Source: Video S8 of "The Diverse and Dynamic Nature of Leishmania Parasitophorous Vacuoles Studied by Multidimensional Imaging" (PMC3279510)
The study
The authors film live mouse macrophages infected with amastigotes (the intracellular form) of Leishmania major or L. amazonensis, and use 3D time-lapse imaging and software measurements to follow the parasite-containing vacuoles and the host cell's acidic compartments.

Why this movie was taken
It follows L. major parasites and host acidic vesicles together in one macrophage (bone marrow-derived, according to the methods). Part A shows fluorescence: parasites expressing DsRed2 are red (orange in places), and Lysotracker, a dye that accumulates in acidic compartments, is green. Part B shows the software's objects: grey surfaces are parasites, built from the DsRed2 signal; green dots are spots assigned to macrophage acidic vesicles (1 µm in diameter) by Lysotracker intensity. The parts appear to play one after the other, so the clock probably restarts. Filming began 24 h after infection according to the caption (the related figure says 48 h). The clock shows days and hours from the start of filming, and the last frame reads 1 d 05:45. Scale bar 5 µm. The frame interval is not stated.

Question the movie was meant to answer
How do the parasites and the number of host acidic vesicles behave over time in an infected macrophage?

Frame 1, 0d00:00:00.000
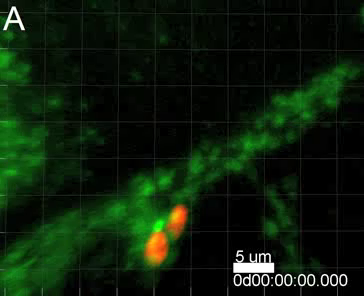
This bone marrow-derived macrophage is host to *L. major* amastigotes, which live inside the compartment meant to destroy them. Macrophages normally deliver engulfed material to late endosomes and lysosomes, where proton pumps acidify the lumen and activate hydrolases. Amastigotes tolerate this acidity, and their parasitophorous vacuole keeps exchanging membrane and contents with those organelles. In other work, *L. major* vacuoles fit tightly and usually split as parasites divide, whereas *L. amazonensis* vacuoles swell and hold many parasites. The experiment asks whether the host's pool of acidic vesicles grows, shrinks or redistributes as the parasites persist or multiply.

The infection is established but light at the start: two DsRed2-expressing amastigotes, each roughly 4 µm long, lie close together at one edge of the macrophage. They may be daughters of a recent division, though a single frame cannot show that. No spacious vacuole surrounds them, consistent with tight compartments, although the vacuole membrane is unlabelled. The host still maintains many acidic organelles, with Lysotracker-positive vesicles crowding its body and a long process. The brightest acidic spot abuts one amastigote; it is probably a host lysosome near or joining the vacuole, but an acidic organelle of the parasite itself is possible.

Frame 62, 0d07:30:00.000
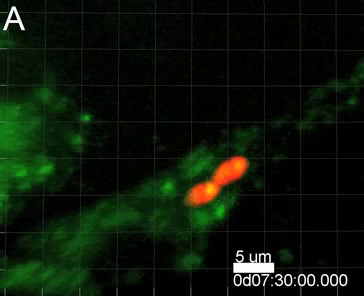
The macrophage is carrying its parasites deeper into the cell's long axis rather than killing them, and neither has divided: there are still two strongly DsRed2-positive amastigotes after 7.5 h. The pair ends about 9 µm nearer the long process, with nearly all of the advance made by 4 h. Amastigotes have only a vestigial flagellum, so the host probably supplies the force, through motors on microtubules or through shifting cytoplasm. Because nearby acidic vesicles advance with them, bulk rearrangement of the host fits well. Between about 2.75 and 4.25 h the two pass side by side and exchange places, so the larger amastigote, which trailed at first, now leads. They alternately touch and part, so contact does not show whether they share a vacuole.

The bright acidic spot leaves the amastigote's surface early, yet a spot of similar size stays within about 3.5 µm of the pair throughout the journey. This favours a mobile host lysosome moving with them over a parasite organelle. Meanwhile the process thins and loses about three-quarters of its Lysotracker signal, half of it in the first hour, while the neighbouring cell stays bright. Retraction or redistribution therefore fits better than dye fading.

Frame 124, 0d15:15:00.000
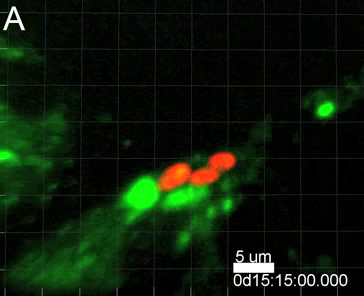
One amastigote now divides inside the macrophage, so the host is not containing the infection: two DsRed2-positive parasites become three. The larger amastigote, nearer the long process, broadens by 10 h, is round at about 10.5 h and notched by 11 h, and by 11.75 h has become two slimmer daughters joined at one end. Widening and then notching fits the lengthwise cleavage typical of trypanosomatids. The other amastigote stays single, so their cycles are not synchronized, which makes it less likely that the original pair were newly divided sisters.

From a diffuse Lysotracker patch at 9.5-9.75 h, the host gains within 15 minutes an intensely positive body about 5 µm across, pressed against the parasites. It enlarges, becomes lobed, then separates into a round body and a dimmer, elongated one. Its sudden appearance suggests lysosome fusion or acidification of engulfed material, perhaps debris; no amastigote disappears, so it is not evidence of killing. Signal in the rest of the host also recovers by roughly half by 12 h, without a matching rise in the neighbouring cell. A small lobe is gone by 15 h, when a similar acidic vesicle appears in the process and runs about 8 µm along it in 15 minutes, as expected of motor-driven lysosome transport.

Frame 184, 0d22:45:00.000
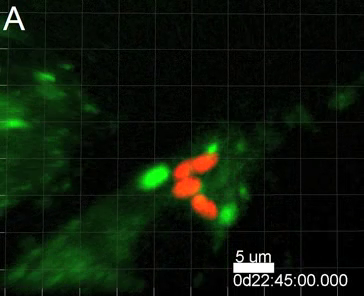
The infection doubles as the lagging amastigote divides, giving four DsRed2-positive parasites from the original two. This parasite is broad until 19.5 h, notched at 19.75 h and a bent, two-lobed body at 20 h; two daughters lie end to end by 20.75-21 h, about 9 h after its neighbour divided. Meanwhile the earlier daughters part near 17.25-17.75 h, touch again at 18-18.5 h, and from 18.75 h stay clear of each other for about two hours, lying several micrometres apart at 19 h. That spacing suggests that their vacuole has split, as expected for *L. major*. All four are nearly touching again by 21 h, so contact alone does not show a shared vacuole.

The host's acidic surge subsides: the elongated body breaks into smaller vesicles and the round one roughly halves in area but persists, which fission, dispersal or content digestion could explain. The bright vesicle in the process travels back and lies between the parting daughters by 17.25 h, so acidic organelles shuttle both ways past the parasites. From about 20 h another acidic vesicle, about 2 µm across, keeps beside one of the earlier daughters. Acidic vesicles repeatedly abut parasites, yet none loses its DsRed2 signal, so contact brings no visible killing.

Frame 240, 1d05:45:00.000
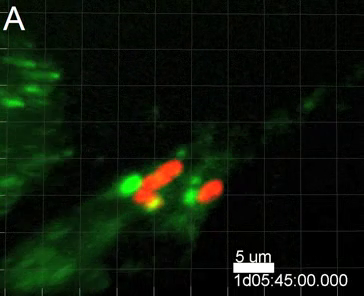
The infection pauses at four amastigotes while the macrophage repeatedly rearranges them. All four are separately visible at 1 d 02:15 and 1 d 04:30, and the overlapping group plus one outlier at the end fits the same four. The two daughters from the first division have gone about 18 h without visibly dividing again, so their cycle is at least that long.

The parasites regroup within an hour or so, and one repeatedly lies several micrometres from the rest, sometimes with acidic vesicles between them. This strengthens the case for separate *L. major* vacuoles moved by the host's cytoskeleton. The acidic vesicle beside the outlying amastigote stays within about 2 µm of it until about 1 d 03:00, even as that parasite swings several micrometres around the group, then lies closer to the other parasites by 03:45. That suggests docking or shared transport, ending in release, rather than chance contact. The large acidic body also persists beside the group without engulfing it.

At the end, Lysotracker and DsRed2 overlap at one parasite's edge. That could be a fusing lysosome, or simply a vesicle above or below; DsRed2 loss is not evident. Bright acidic vesicles remain few, with no clear rise accompanying the doubled parasite load.

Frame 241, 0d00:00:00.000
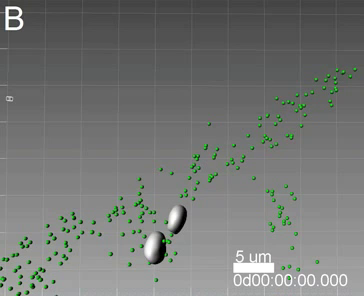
The infection is back at its starting point because the clock has restarted: the change from four parasites to two is not killing. The reconstruction confirms two separate amastigotes, about 4 µm long, with a narrow gap between their surfaces and an acidic vesicle near it. This allows two tight vacuoles, although neither vacuole membrane is labelled.

The macrophage begins with a large, dispersed acidic compartment, probably late endosomes and lysosomes. Well over 150 spots extend through its body and long process, matching the Lysotracker pattern. A separate cluster beyond the parasites could belong to another process or another cell. Several spots abut the larger amastigote, but most lie elsewhere, so the parasites have not drawn in most of the host's acidic vesicles.

These spots report number, not volume or acidity. Vesicle fusion could therefore lower the count without losing acidic volume, while dye fading could lower it without losing vesicles.

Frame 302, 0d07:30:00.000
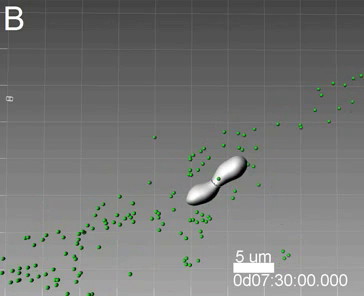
The macrophage loses about half of its detectable acidic vesicles in the first 6 h and then partly regains them, while its two parasites persist. Spots fall from about 165 to 80-90 at 5.5-6 h and return to about 110 by 7.5 h. The loss is local: the long process drops from about 54 spots to about 26 and the cluster beyond the parasites is almost gone by 2.25 h, together accounting for about three-quarters of the net fall, while the cell body holds most of its spots. Dye fading should dim all regions and could not bring spots back, so retraction, redistribution or vesicles leaving view is more likely, though fusion could also lower the count. The complete absence of spots at 1 h is a detection gap, because they return by 1.25 h.

The parasites make nearly all of their journey by 4 h, then pivot with little net travel, which supports host remodelling as the driver. Only about 10-20 spots at a time lie within 2 µm of them and few touch, so there is no sign of large-scale recruitment to their vacuoles. The neck that often joins the two amastigotes is probably merged DsRed2 signal: it forms and vanishes as they approach and part, so it is neither division nor proof of a shared vacuole.

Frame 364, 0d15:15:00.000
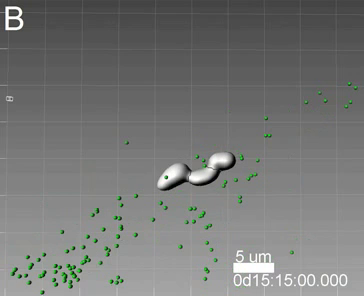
One amastigote completes division while the macrophage's acidic vesicles rebound and then decline again. The reconstruction shows the parasite nearer the process broad and dimpled at 10 h, round by 10.25 h and notched at 10.75-11 h. By 11.75 h it has resolved into two slender daughters in a V, so cleavage takes about an hour after a slower widening. The daughters then straighten, fold and straighten again into a chain, probably moved by host cytoplasm. The undivided parasite is clearly separate at 11.25 h, confirming that its earlier neck was merged signal.

Spot number falls to about 80 near 8.75 h, climbs to 130-147 at 11-12.25 h, close to the 165 at 0 h, then falls back to about 95-100 by 15.25 h. The rise spans the division but begins by 9.5 h, and timing in one cell cannot link the two. It does show that the earlier fall was largely reversible, which argues against dye fading. Vesicles gather beside the dividing parasite and along the process, then thin out there. The large acidic body carries far fewer spots than its area would predict, so the count misses much of its added volume, probably because intense signal is excluded from the vesicle class.

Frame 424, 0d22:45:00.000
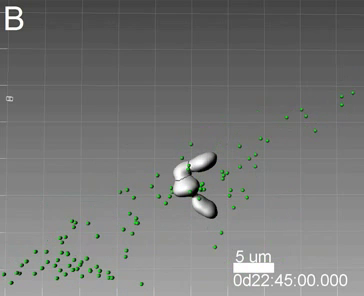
The infection reaches four amastigotes as the lagging parasite divides, and the host's acidic vesicle count does not rise to match. The reconstruction follows the undivided parasite as a broad ovoid until 19.5 h, a waisted body at 19.75 h, a folded pair of lobes at 20 h and an unfolded, longer body at 20.25-20.5 h; four parasites are resolved by 20.75-21 h. The folded and then waisted shapes probably mean that the daughters are already swinging end to end while still joined, as after the first division.

The earlier daughters have clear space between them at 17.75 h, rejoin at 18-18.5 h, then separate again from 18.75 h and lie about 7 µm apart, centre to centre, at 19 h. This supports separate vacuoles by then. All four gather by 21 h, so proximity is reversible, and host transport probably drives it.

Acidic spots fluctuate between about 80 and 110 and end slightly fewer than at 15.25 h, leaving fewer per parasite. Those trailing beside the parasites largely clear, while small groups settle among and next to the four bodies, with no more than before lying within about 2 µm of them. This is local repositioning rather than mass recruitment; contact does not prove fusion, and no parasite is lost.

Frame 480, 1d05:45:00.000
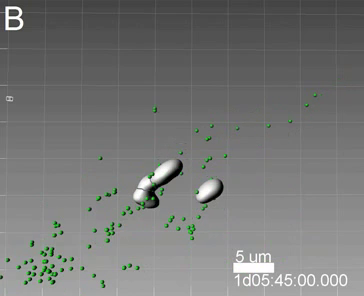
The infection holds at four amastigotes, which the macrophage neither kills nor confines to one place. A single merged mass at 1 d 01:00 is overlapping DsRed2 signal, because three bodies reappear there by 1 d 02:15 beside the outlying fourth. By 1 d 04:30 two parasites lie clear of the others, supporting separate tight vacuoles for at least those two. Three then regroup in a chain within about an hour, as expected if host motors or cytoplasmic movement carry the vacuoles.

The macrophage's acidic vesicles redistribute without net gain. A group gathers beneath three parasites at 1 d 02:15 but has largely dispersed by 02:30, so it is not lasting recruitment. Spots repeatedly appear on or near the outlying parasite, but they cannot be followed as one vesicle, and the bright vesicle seen beside it in fluorescence is mostly not represented by a spot. The count stays near 80-110 and ends at about 90, like that at 22:45 and well below the start, despite twice as many parasites. By now the process holds only about a dozen spots, so the missing vesicles are mainly those that once filled it and the outlying cluster. Fusion, transport or vesicles leaving view could explain this, so lower number need not mean lost acidic capacity.

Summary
*L. major* amastigotes live and divide in a macrophage's acidic degradative pathway, in vacuoles that probably fit each parasite tightly. This macrophage starts with two DsRed2-positive parasites and many Lysotracker-positive vesicles spread through its body and long process. Within about 4 h the pair advances some 9 µm or more toward the process, probably carried by host motors or cytoplasmic flow, while the process loses most of its acidic signal. One parasite has become two daughters by 11.75 h. The other divides by 21 h, giving four. All four persist to 1 d 05:45, repeatedly separating and regrouping, which supports separate vacuoles for at least some.

The macrophage forms an intensely acidic body beside the parasites between 9.75 and 10 h. The body splits and shrinks without any parasite disappearing. Acidic vesicles move both ways along the process and sometimes touch parasites, but contact brings no visible killing. The vacuole membranes are unlabelled, so fusion with them cannot be seen directly.

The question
The movie answers partly. The parasites survive, move and double from two to four: both parts show three bodies by 11.75 h and four by 21 h. Detected acidic vesicles fall from about 165 to 80-90 by 6 h, rebound to 130-147 at 11-12.25 h around the first division, then settle near 95 from 16 h to the end. Vesicle number therefore does not rise with parasite number. The early fall precedes both divisions, so parasite multiplication cannot explain it. Most of the net loss is in the long process and an outlying cluster; the cell body keeps roughly 50-60. Dye fading is an unlikely main cause, because the count and the host's signal recover and the neighbouring cell shows no decline. Retraction, fusion and vesicles leaving view remain possible, and one cell without an uninfected control cannot show that infection causes the decline.

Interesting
1. Acidic volume and vesicle number can diverge. Part A shows large and small intensely acidic bodies beside the parasites, but part B places several-fold fewer spots on them than on ordinary host signal. Selection by intensity probably excludes them, and lysosomes may have fused or engulfed material may have been acidified. I am confident of the mismatch, less of its cause. Volume rendering with LAMP1 and a preloaded dextran could test this.

2. The two amastigotes divide about 9 h apart within one host, the larger first, and the first daughters do not visibly divide again for about 18 h. Parasite-intrinsic timing or different vacuole conditions could explain this. The asynchrony is clear, but two divisions are too few to generalize. Lineage tracking across many cells, with vacuole pH sensors, would help.

3. Parasites scatter and regroup within about an hour, and a bright acidic vesicle stays within about 2 µm of an outlying parasite for some 7 h. Host motors could carry vacuoles with docked lysosomes; in *L. infantum* infection, microtubules and dynein are needed for vacuoles to meet lysosomes (PMC7386624). The movement is clear; docking is tentative. Faster imaging with a vacuole-membrane marker and dynein, kinesin or microtubule inhibition could test it.

